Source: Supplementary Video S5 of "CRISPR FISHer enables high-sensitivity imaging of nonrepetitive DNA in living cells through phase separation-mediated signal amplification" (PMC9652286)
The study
The authors label chosen DNA sequences in living human cells with dCas9, a single guide RNA carrying PP7 aptamers, and a GFP fusion protein (foldon-GFP-PCP) that binds those aptamers. They use it on chromosomal genes, broken chromosome ends, small extrachromosomal circular DNAs (eccDNAs) and viral DNA.

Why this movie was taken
It belongs to a set (Videos S3-S5) comparing the movement of an eccDNA with that of a chromosomal locus. This one is labelled PPP1R2, a nonrepetitive gene on chromosome 3. The cells are most likely HepG2, as in the matching figure. Left: 3D view of the green GFP signal marking PPP1R2, in a gridded box. Right: the software's 3D track plot, with axes in µm, a 3 µm scale bar, and colour keys for displacement length and time; it is not a cell image. The tracking covers a 5-min period according to the paper; no clock is printed and the frame interval is not given.

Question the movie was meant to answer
How do the labelled PPP1R2 loci move within the nucleus over a few minutes, and how far?

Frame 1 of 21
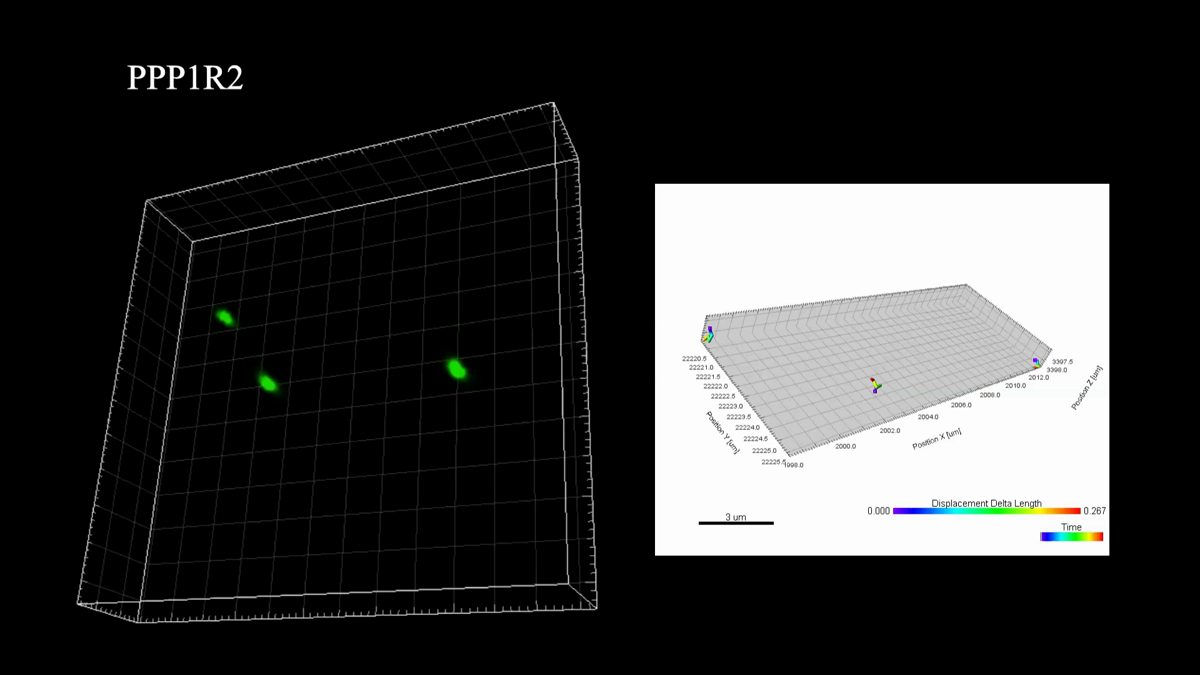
Three labelled copies of PPP1R2 are held in the chromatin of what is probably a single HepG2 nucleus. At each copy, dCas9 and its guide RNA bind the gene, and PP7 aptamers on the guide capture foldon-GFP-PCP. Foldon makes this protein trimerise, so each trimer can recruit more aptamer-bearing guides, and local assembly brightens a single nonrepetitive site into a visible focus. The GFP therefore reports the gene's position, not its transcription.

The frame shows three compact, well-separated foci against a dark background, so little unbound reporter is visible at this display setting. Two lie nearer each other, but the plot's axes put them about 5 µm apart, too far for typical sister chromatids. Separate chromosome 3 copies are likelier, though without a nuclear marker I can't exclude a neighbouring nucleus. The foci's shared elongation probably reflects poorer axial resolution, not stretched chromatin.

In other interphase cells, thermal and ATP-dependent forces jostle a locus while the chromosome polymer tethers it. The movie tests how far that tether lets PPP1R2 wander, for comparison with an eccDNA. One frame cannot show motion, but the plot already displays the tracks, and their short, tightly folded paths suggest confinement. The displacement key, topping out at 0.267 µm, adds little: it is probably a per-step measure and does not limit how far a copy can travel in total.

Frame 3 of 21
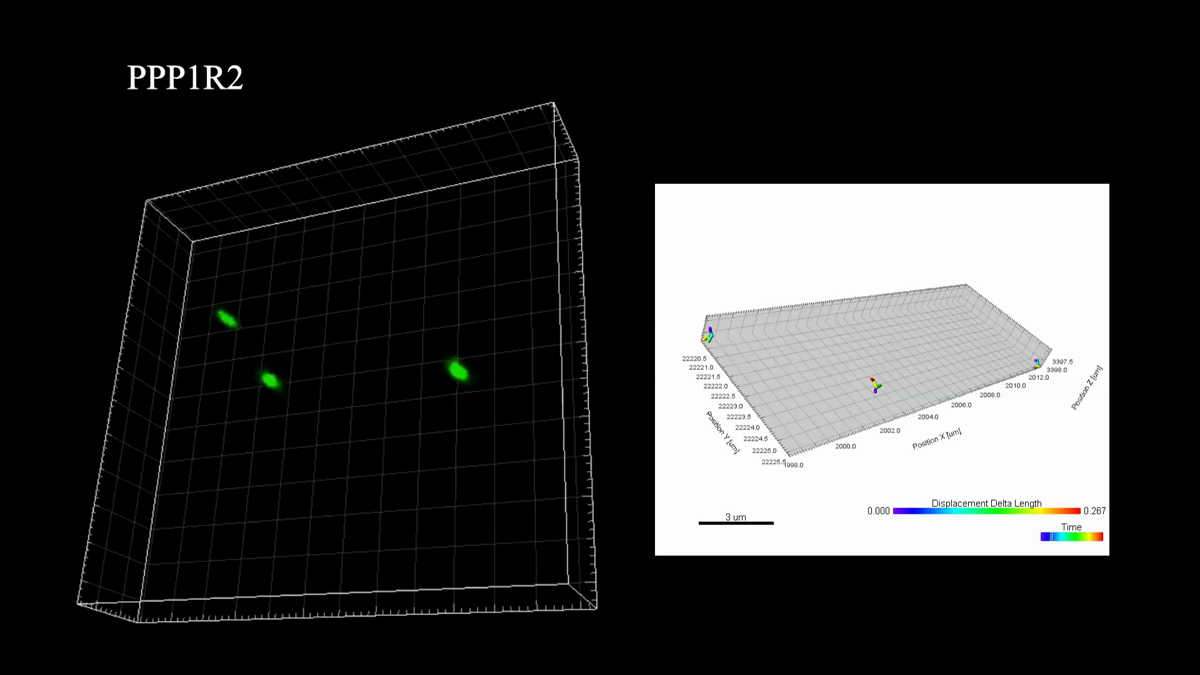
The three PPP1R2 copies shift slightly within their own neighbourhoods, and none travels across the nucleus. All three share a small displacement in the same direction, which probably comes from drift or rotation of the whole nucleus or cell. On top of that they move differently: the middle copy shifts toward its nearer neighbour while the other two shift slightly the opposite way, narrowing the gap between the close pair by a few percent. Judged roughly against the plot axes, that is about 0.2 µm, close to the measurement limit in this projected view.

Such uncoordinated movement fits each copy being jostled by its own surrounding chromatin, and a small approach like this need not mean that the two copies attract or pair. All three foci persist, so the reporter remains assembled at each gene. The outer copy of the pair looks narrower and longer, probably through noise or axial blur; real stretching or sister separation cannot be inferred.

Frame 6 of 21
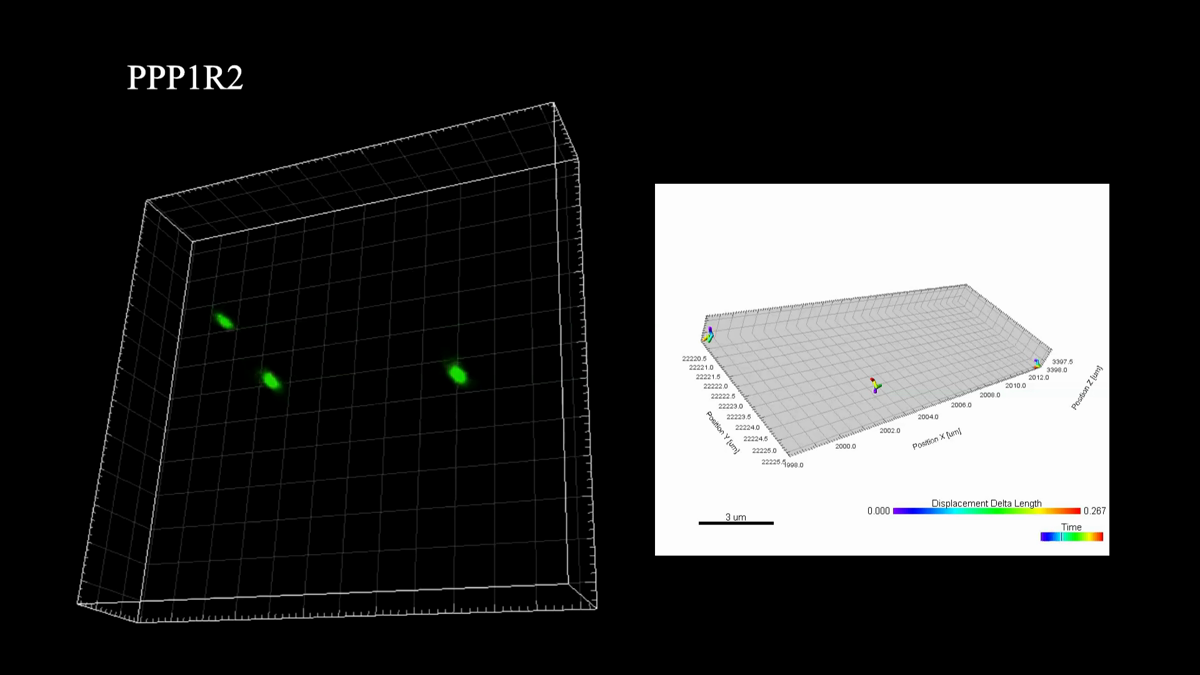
The two PPP1R2 copies farthest apart have each moved roughly 0.2 µm since the last note, judged against the plot axes, while the middle copy stays almost still. The two movers share part of their direction, so some of this could again be drift of the whole nucleus, offset at the middle copy by its own local motion. Rigid drift or rotation cannot explain all of it: the line joining the close pair turns by about 3°, whereas the line from the middle copy to the distant one tilts slightly the other way.

The close pair's gap is essentially unchanged, so its earlier narrowing did not continue. That weakens any idea of active pairing and fits back-and-forth jostling of tethered chromatin, although motion in depth is poorly seen here. All three foci remain single and compact; their small changes in outline probably reflect noise or axial blur, with no clear sign of reporter loss or of a copy splitting.

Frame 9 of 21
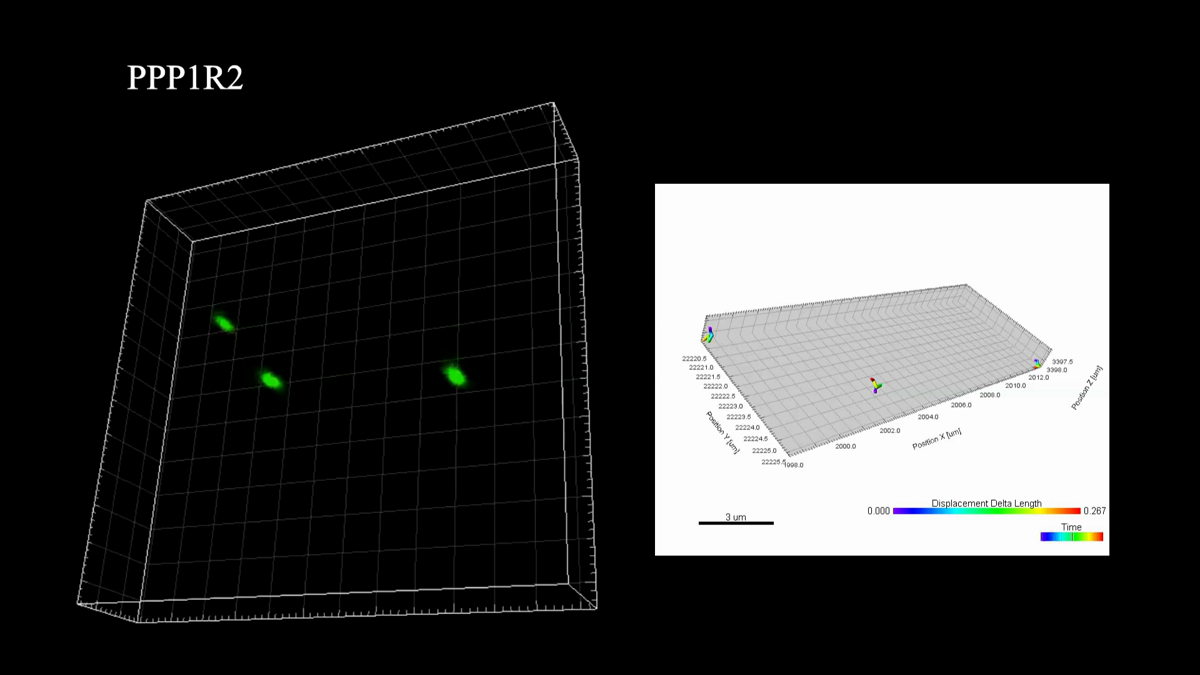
The three PPP1R2 copies stay confined to their own chromatin neighbourhoods. The outer copy of the close pair and the distant copy each shift by only about 0.1 µm, judged roughly against the plot axes, while the middle copy's centre barely moves. The two movers share part of their direction, so slight nuclear drift may contribute, but the distant copy also moves sideways toward the middle one. Simple drift of all three would not leave the middle copy behind, so local chromatin jostling probably adds to it.

The close pair's gap narrows again by roughly 3%, after holding steady in the last interval. A step this small is near the measurement limit and does not revive the idea of pairing.

The middle focus now lies at a shallower angle and the distant one looks slightly broader. Noise, or movement in depth through the elongated blur, explains this better than a change in the gene's shape. Each focus stays single, so the reporter remains assembled, with no sign of a copy splitting.

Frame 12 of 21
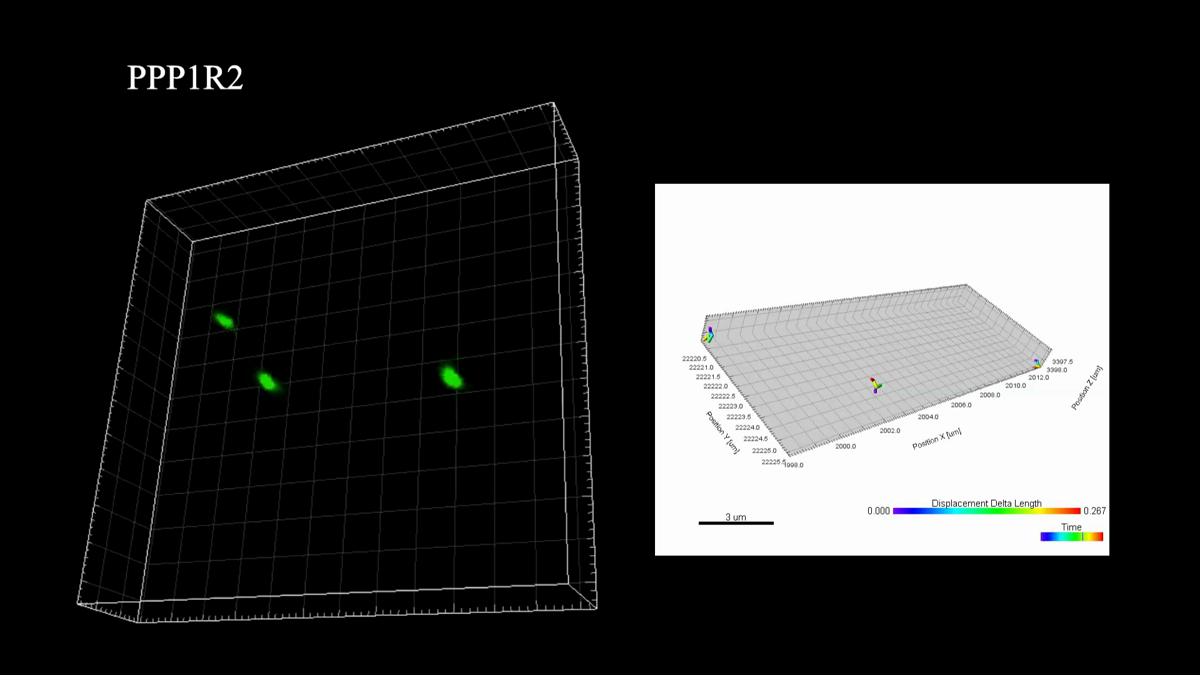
The middle PPP1R2 copy, almost still over the last two intervals, now moves about 0.2 µm (judged against the plot axes), so its earlier stillness was not a lasting anchor. The distant copy makes nearly the same move in the same direction, leaving the spacing and angle between these two essentially unchanged. Their paired step could come from drift of the whole nucleus, but two copies about 11 µm apart could also match by chance.

The outer copy does not follow: it shifts nearly 0.2 µm in a different direction, turning the line to the middle copy by about 4° with only about a 1% change in their gap. If the nucleus did drift, the outer copy must have moved about 0.4 µm against that drift, more than any single step so far, so drift is possible but not settled. In-plane rotation of the nucleus should also have turned the middle-to-distant line, so local chromatin motion probably contributes here, although tilting in depth could add to it. The nearly steady gap gives no support for pairing.

The middle focus returns to a steeper angle, consistent with noise or axial blur rather than a lasting change in the locus.

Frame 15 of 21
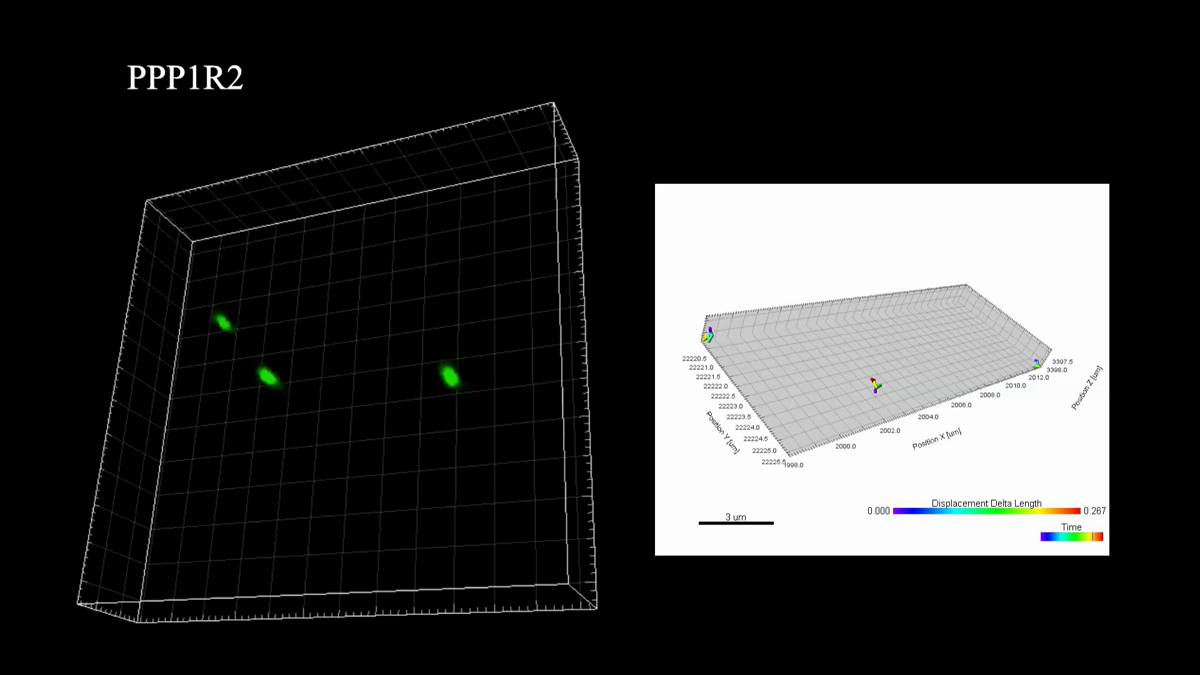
The middle PPP1R2 copy now makes the largest move so far, about 0.3 µm judged roughly against the plot axes, while the outer and distant copies each shift by only about 0.1 µm, near the measurement limit. Unlike the last interval, the middle and distant copies do not travel together. The lines from the middle copy to its two neighbours turn in opposite senses, about 4° and 1°, so drift or in-plane rotation of the nucleus cannot account for the step. Local jostling of the middle copy's chromatin is likelier, although movement in depth could contribute.

The step narrows the close pair's gap by roughly 5%. That gap has now narrowed in three intervals and held within about 1% in two, leaving it about 10% shorter than at the start. A slow wander of tethered chromatin or a change in depth could do this, so it is not evidence for pairing.

All three foci stay single, so the reporter remains assembled; their altered tilts probably reflect blur or noise.

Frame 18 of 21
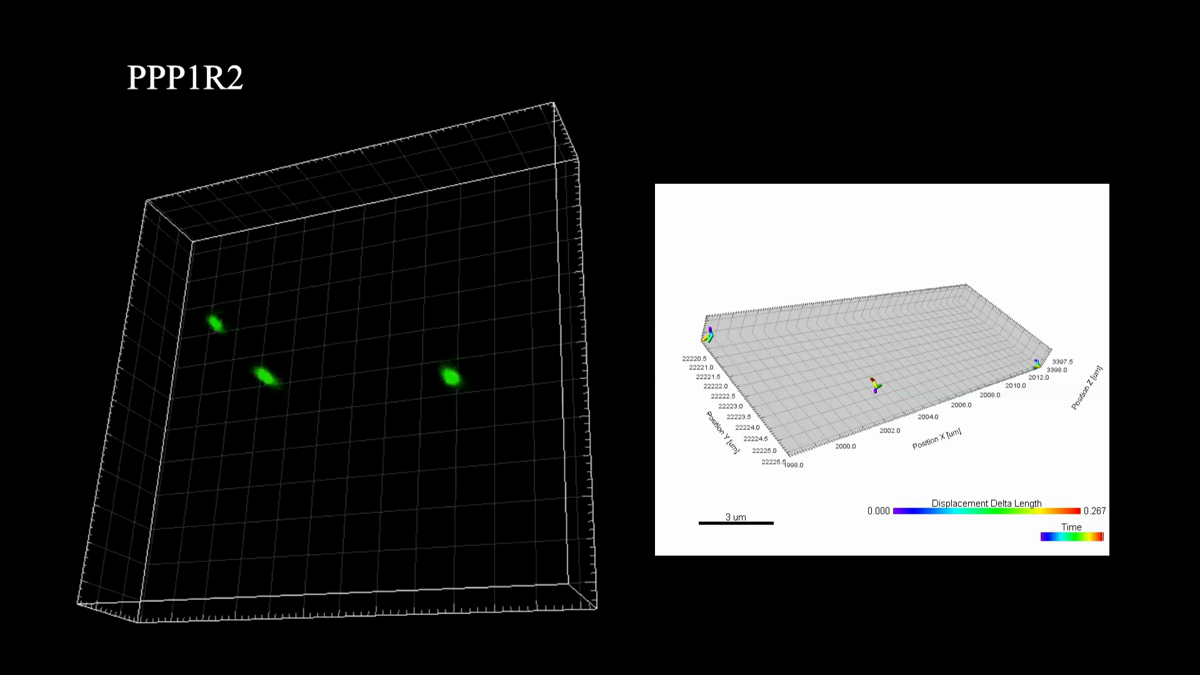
The outer PPP1R2 copy now makes the largest move of the recording, roughly 0.5 µm judged against the plot axes, while the middle copy shifts only about 0.1 µm and the distant one hardly moves. The line between the close pair turns by about 4° while the middle-to-distant line keeps its angle, so drift or in-plane rotation of the nucleus cannot explain the step. The outer copy's path runs oblique to its focus's long axis, which probably marks depth: the larger share lies across that axis, so rising or sinking may add to the move but cannot account for all of it. Local motion of its own chromatin is likelier, whether thermal or ATP-driven.

The step widens the close pair's gap by about 4%, reversing most of the last narrowing, though the two copies still end about 7% closer than they began. A gap that can reopen this quickly gives no support for pairing.

Each copy has now had both quiet and active intervals, yet none has left its neighbourhood, as expected for tethered loci. All three foci stay single, so the reporter remains assembled. The plot's time marker has reached its end, so this is the last recorded position.

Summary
PPP1R2 is part of a long chromatin fibre, so the locus is jostled by its surroundings but held by its neighbours along the chromosome. dCas9 and the PP7-bearing guide recruit trimerised foldon-GFP-PCP to each copy, making its position visible. The 21 frames hold only seven recorded time points, each repeated, and the plot's time marker advances in six equal steps. If these span the 5 minutes reported by the paper, the copies were sampled about every 50 s, but no clock confirms this.

Three separate copies persisted throughout. The outer and distant copies moved by about 0.2–0.25 µm between frames 3 and 6, while the middle copy stayed nearly still (roughly 0.8–1.7 min). The middle and distant copies shifted together between frames 9 and 12 (2.5–3.3 min), possibly through nuclear drift, although the outer copy did not follow. The middle copy made a separate move of about 0.3 µm by frame 15 (4.2 min), and the outer copy moved about 0.5 µm by frame 18, the last time point (5 min). The close pair's gap narrowed by about 10% in uneven steps, then partly reopened. No focus visibly split, merged or disappeared.

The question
The movie answers this partly. PPP1R2 loci make small, irregular and only partly shared movements within local neighbourhoods. Comparing frames 1 and 18, projected net shifts are roughly 0.8 µm for the outer copy, 0.5 µm for the distant one and 0.45 µm for the middle one, against separations of about 5–15 µm. Frames 6, 9, 15 and 18 show the differing moves. The plot's 0.267 µm key probably describes single steps, yet the outer copy's last step looks larger, so the key's range or my calibration is uncertain; it does not limit total travel. The short, folded tracks fit tethering, and slow, constrained subdiffusion is typical of genomic loci elsewhere (PMC4560783). Drift, poorly resolved depth and only seven time points prevent proof of confinement. The companion eccDNA movie shows foci whose tracks wander over several micrometres in eleven time points, whereas the chromosome 3 repeat movie shows short local tracks like these. The intervals may differ and eccDNA tracks could swap foci, so the contrast is qualitative.

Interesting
Three copies are visible. This could mean an extra chromosome 3 or 3q segment, or a locus in an adjacent nucleus. The chromosome 3 repeat movie shows four foci, which makes more than two copies plausible, but replicated copies or a second nucleus could also explain it. I am confident of three foci, but not of their origin. A nuclear stain, karyotyping and DNA FISH for PPP1R2 and the chromosome 3 centromere would distinguish these.

The outer and distant copies end with net shifts in broadly similar directions, while the middle copy ends displaced the other way along one axis. Nuclear drift may therefore hide a larger local move by the middle copy, roughly 0.9 µm relative to the others; nuclear deformation, rotation in depth or the middle copy's own movement in depth could also contribute. Confidence is moderate to low. Tracking a lamina marker and several reference loci would allow correction.

Copies alternate between quiet and active intervals at different times. This could reflect local differences in tethering or ATP-driven forces, or simply random motion and localisation error sampled only six times. Confidence is low. Longer, faster 3D tracking with fixed-cell controls, ATP depletion and transcription inhibition, alongside nascent-RNA labelling, would test it.

